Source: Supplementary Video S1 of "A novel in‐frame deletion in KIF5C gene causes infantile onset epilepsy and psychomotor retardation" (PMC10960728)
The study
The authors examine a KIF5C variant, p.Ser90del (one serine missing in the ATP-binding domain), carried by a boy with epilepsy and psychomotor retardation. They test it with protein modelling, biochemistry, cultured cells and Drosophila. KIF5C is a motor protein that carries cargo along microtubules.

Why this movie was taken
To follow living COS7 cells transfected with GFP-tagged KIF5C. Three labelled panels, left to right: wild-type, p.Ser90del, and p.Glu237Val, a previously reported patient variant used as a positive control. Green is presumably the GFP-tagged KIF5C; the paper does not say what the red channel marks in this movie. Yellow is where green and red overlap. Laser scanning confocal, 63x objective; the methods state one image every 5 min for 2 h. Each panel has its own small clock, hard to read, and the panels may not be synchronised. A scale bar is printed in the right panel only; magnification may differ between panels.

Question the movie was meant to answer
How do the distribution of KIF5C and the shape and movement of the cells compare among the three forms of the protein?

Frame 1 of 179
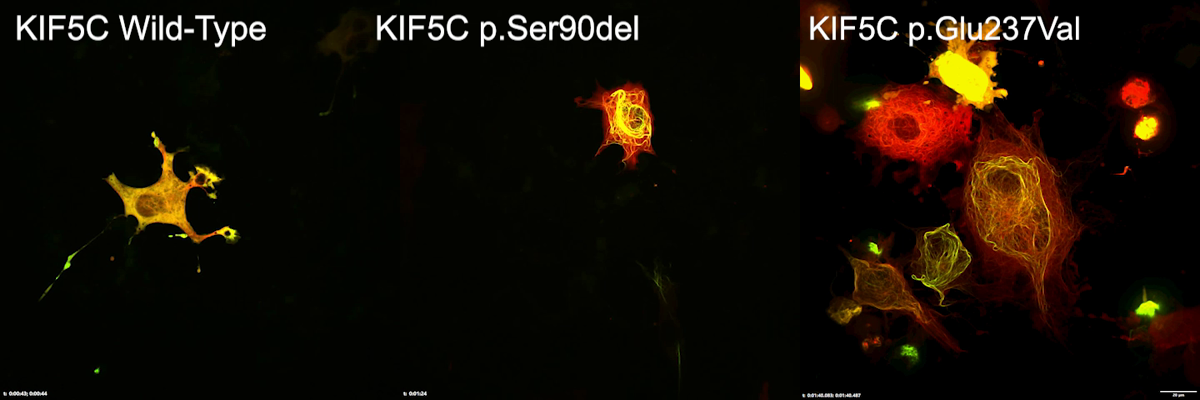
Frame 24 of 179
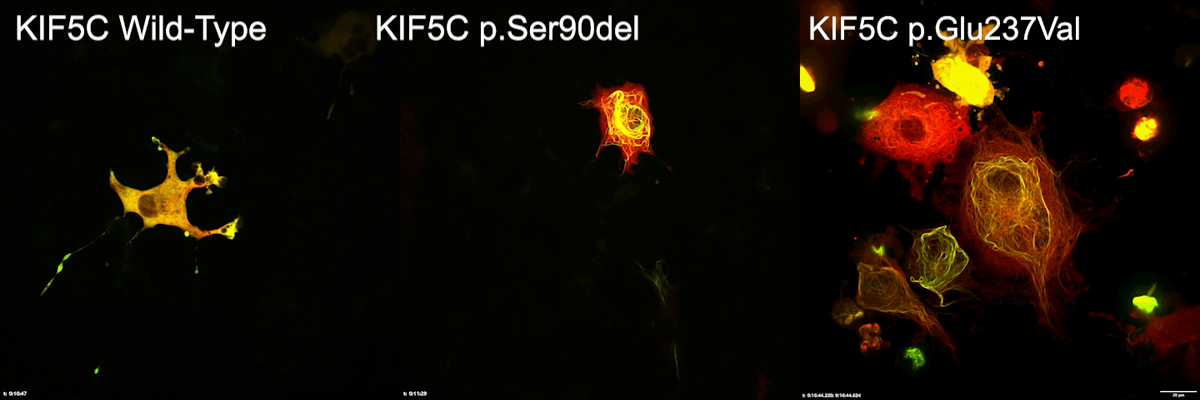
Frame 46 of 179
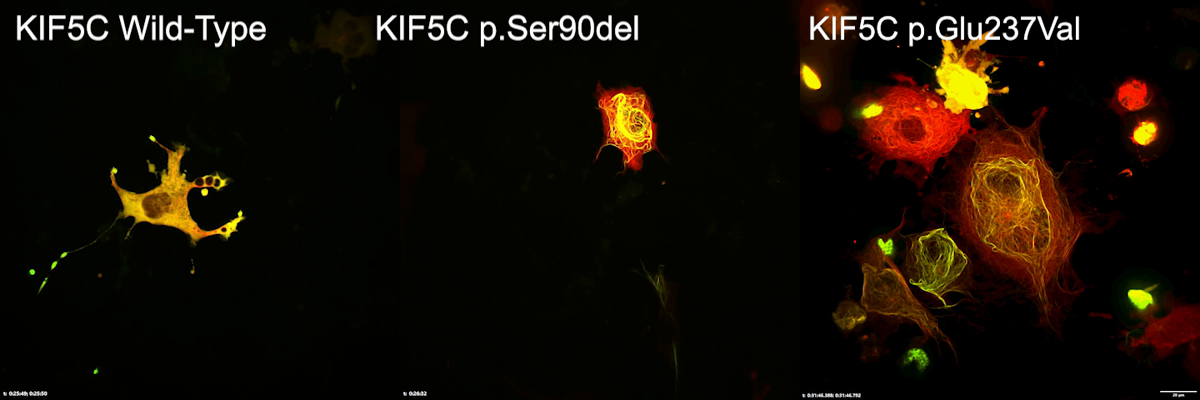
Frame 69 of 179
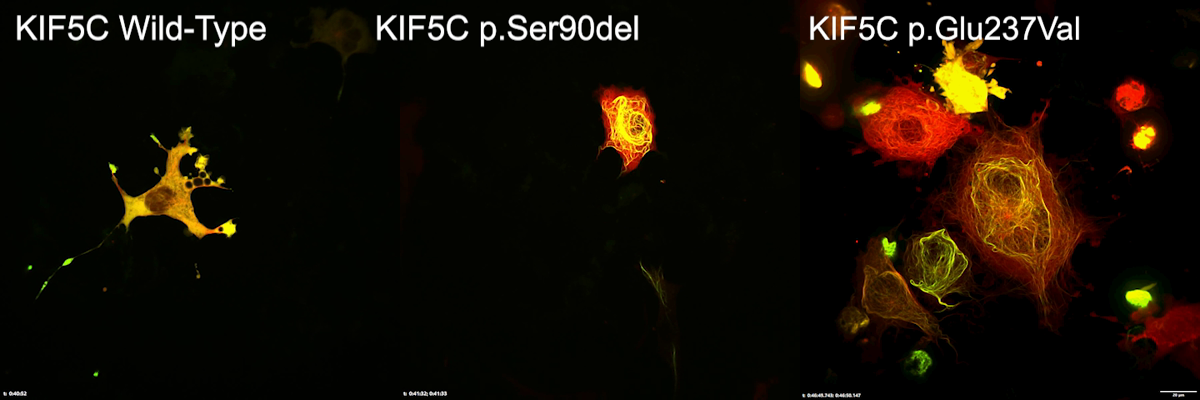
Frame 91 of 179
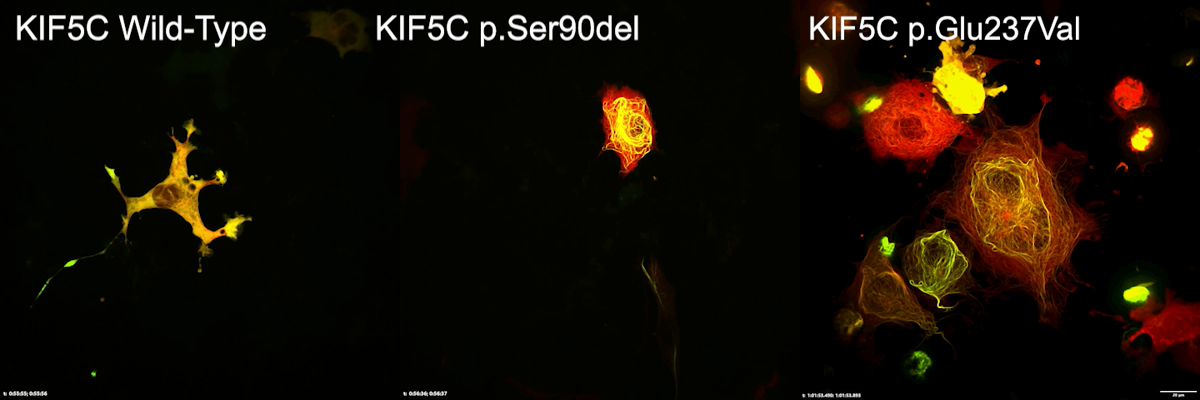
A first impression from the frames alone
A new protrusion opens where an old beaded thread had persisted. From frame 1 a small bead hangs on a barely visible thread below the elbow of the lower arm and stays almost in place through frame 91. A small ruffle then opens at the elbow beside it (frames 85 to 91), swells around the bead's position (frames 100 to 110) and becomes a broad KIF5C-containing ruffle by frame 114. The thread looks like a retraction fibre, and other cells are known to respread along retraction fibres. I infer that leftover adhesion or membrane biased where the new branch formed. KIF5C arrives only once the branch exists, so the motor looks like a follower. This is one event, and chance is possible.

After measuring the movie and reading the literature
New branch opens beside an old beaded thread
One migrating cell put out one new branch at a corner where an old beaded thread was attached, but across the cell new protrusions did not favour thread roots and the thread was being drawn in, so an ordinary active corner or coincidence explains it well enough.

This rests on one branch, one thread and one cell. No adhesion, membrane or actin marker was imaged, so cause cannot be tested. The spatial test that could be run did not support the reader's idea. While the thread existed, 2 of 19 sizeable protrusion events opened within 15 px of a thread root, against 2.5-2.8 expected; within 20 px, 5 of 19 against 3.5-3.7 (p about 0.3). None opened at the other thread-bearing corner. The test is small and cannot exclude a weak bias.

The observation itself is largely there. A thread with a terminal bead hangs from the elbow of the lower arm in the first image, and boosted frame 20 shows it running into the elbow apex. The file contains 23 distinct images about 5 min apart, so the event is five images. Cell area below the elbow stays at 0-43 px for ten images, then reads 79, 131, 63, 250 and 390 px.

Three details differ from the description. The bead is not a fixed landmark: between frames 80 and 110 the gap to the cell fell from 37 to 10 px, about half of it because the bead came in. Growth was not smooth: the first ruffle pulled back at frame 102 and a new one opened beside the thread, and earlier ruffles at or beside the elbow had failed although the thread was there. The lasting branch runs 36-43 degrees off the thread line, although a smaller lobe covers the last bead position.

The simplest account is an active corner that both trails a thread and ruffles. Protrusions in this cell favour convex positions, and fibroblasts on square islands extend lamellipodia from corners (PMC3237434). Against this, the lower-left corner gave no sizeable event. Chance remains a serious rival. For memory speak the shared corner, the covered bead position, a small bulb near the other thread, and one of two measures in an earlier, unreliable test (0.35 of events near threads against 0.20-0.24, p 0.03-0.09). Respreading along retraction fibres is already described for cells leaving mitosis (PMC7614879), so little would be new.

That KIF5C follows the branch cannot be tested: the bead holds KIF5C-GFP from the start, and both colours appear together in the first ruffle.

The paper shows this cell in Figure 4B, bead and branch included, but its arrows and text concern KIF5C aggregation. Figure 5, the supplement text and Video S2 show nothing comparable.

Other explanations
1. Chance co-location in a cell that ruffles at many sites (about 23%). For: thread roots were used no more than expected. Against: several of the few hits fall at one root, the elbow; events in successive images are not independent.

2. Adhesion or membrane memory along the thread (about 12%). For: same corner; thread lasted about 50 min; left lobe covers the last bead position; an earlier automatic test gave 0.35 of events within 12 px of a detected thread, against 0.20 at random (p 0.03) and 0.24 convexity-matched (p 0.09); respreading along retraction fibres is established after mitosis (PMC7614879); a small bulb appeared on the neck leading to the lower-left thread at frame 102, below the size cut. Against: median distance in the same automatic test was no shorter than chance (32.8 px against 26.4-28.6); the root-based test found no excess; the bead retreated before being overrun; the main branch ran 36-43 degrees off the thread line; earlier ruffles at this root failed.

3. Thread of another cell, or debris (<3%): continuous with the elbow at frame 20.

4. Display, splice or drift artefact (<3%): the gap measure is independent of drift and the images are regular.

KIF5C as follower: untestable. Green and red appear together in the first ruffle image (79 px; green 96, red 131), no independent edge marker exists, and the bead already held KIF5C-GFP.

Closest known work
Nearest: PMC7614879 (passages read): daughter cells respread along retraction fibres, which are tethered at their tips by integrin structures and act as a memory of shape. Same: a fibre left behind and later protrusion there. Differs: mitotic exit, many cells, adhesion tested; here one interphase cell, no adhesion marker.
PMC3237434 (passages read): fibroblasts on square islands extend lamellipodia from corners with focal adhesions, which needs paxillin. Same: protrusion at corners. Differs: patterned substrate, PDGF, no thread.
PMC4167701 (passages read): lamellipodia overrun filopodial shaft adhesions in cycles of protrusion and retraction. Same: cyclic ruffles over a thin process. Differs: filopodia in spreading fibroblasts.
PMC10397319, PMC9950420 (not opened; abstract openings seen): migrasomes swell on retraction fibres. Same: bead on a thread. Differs: no respreading in the part seen; no migrasome marker here.
Left as new: at most one anecdote of a new branch at an interphase fibre's root, with no demonstrated link.

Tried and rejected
Automatic thread-distance test: unreliable, because its detector often missed the faint upper part of this thread (elbow events scored 34, 16, 27 and 3.6 px). Its mixed results are reported under the rivals. Replaced by the root-based test, which does register elbow events; one of its five hits at 20 px is arm-tip regrowth at frame 27, listed at (227,229), and from frame 95 on its root rule follows the ruffle tip, which favours hits.
Background phase correlation as a second drift reference: noisy, gave 0.4-4 px downward per image while the bead retreated.
Search for signal beyond the bead: none, though an unlabelled tether cannot be excluded.
My earlier figure of about 30 degrees for the branch angle was an estimate; measured 36-43 degrees. 'More than half' of the gap closing became 'about half'.
No micrometre values: the S1 scale bar is in another panel.

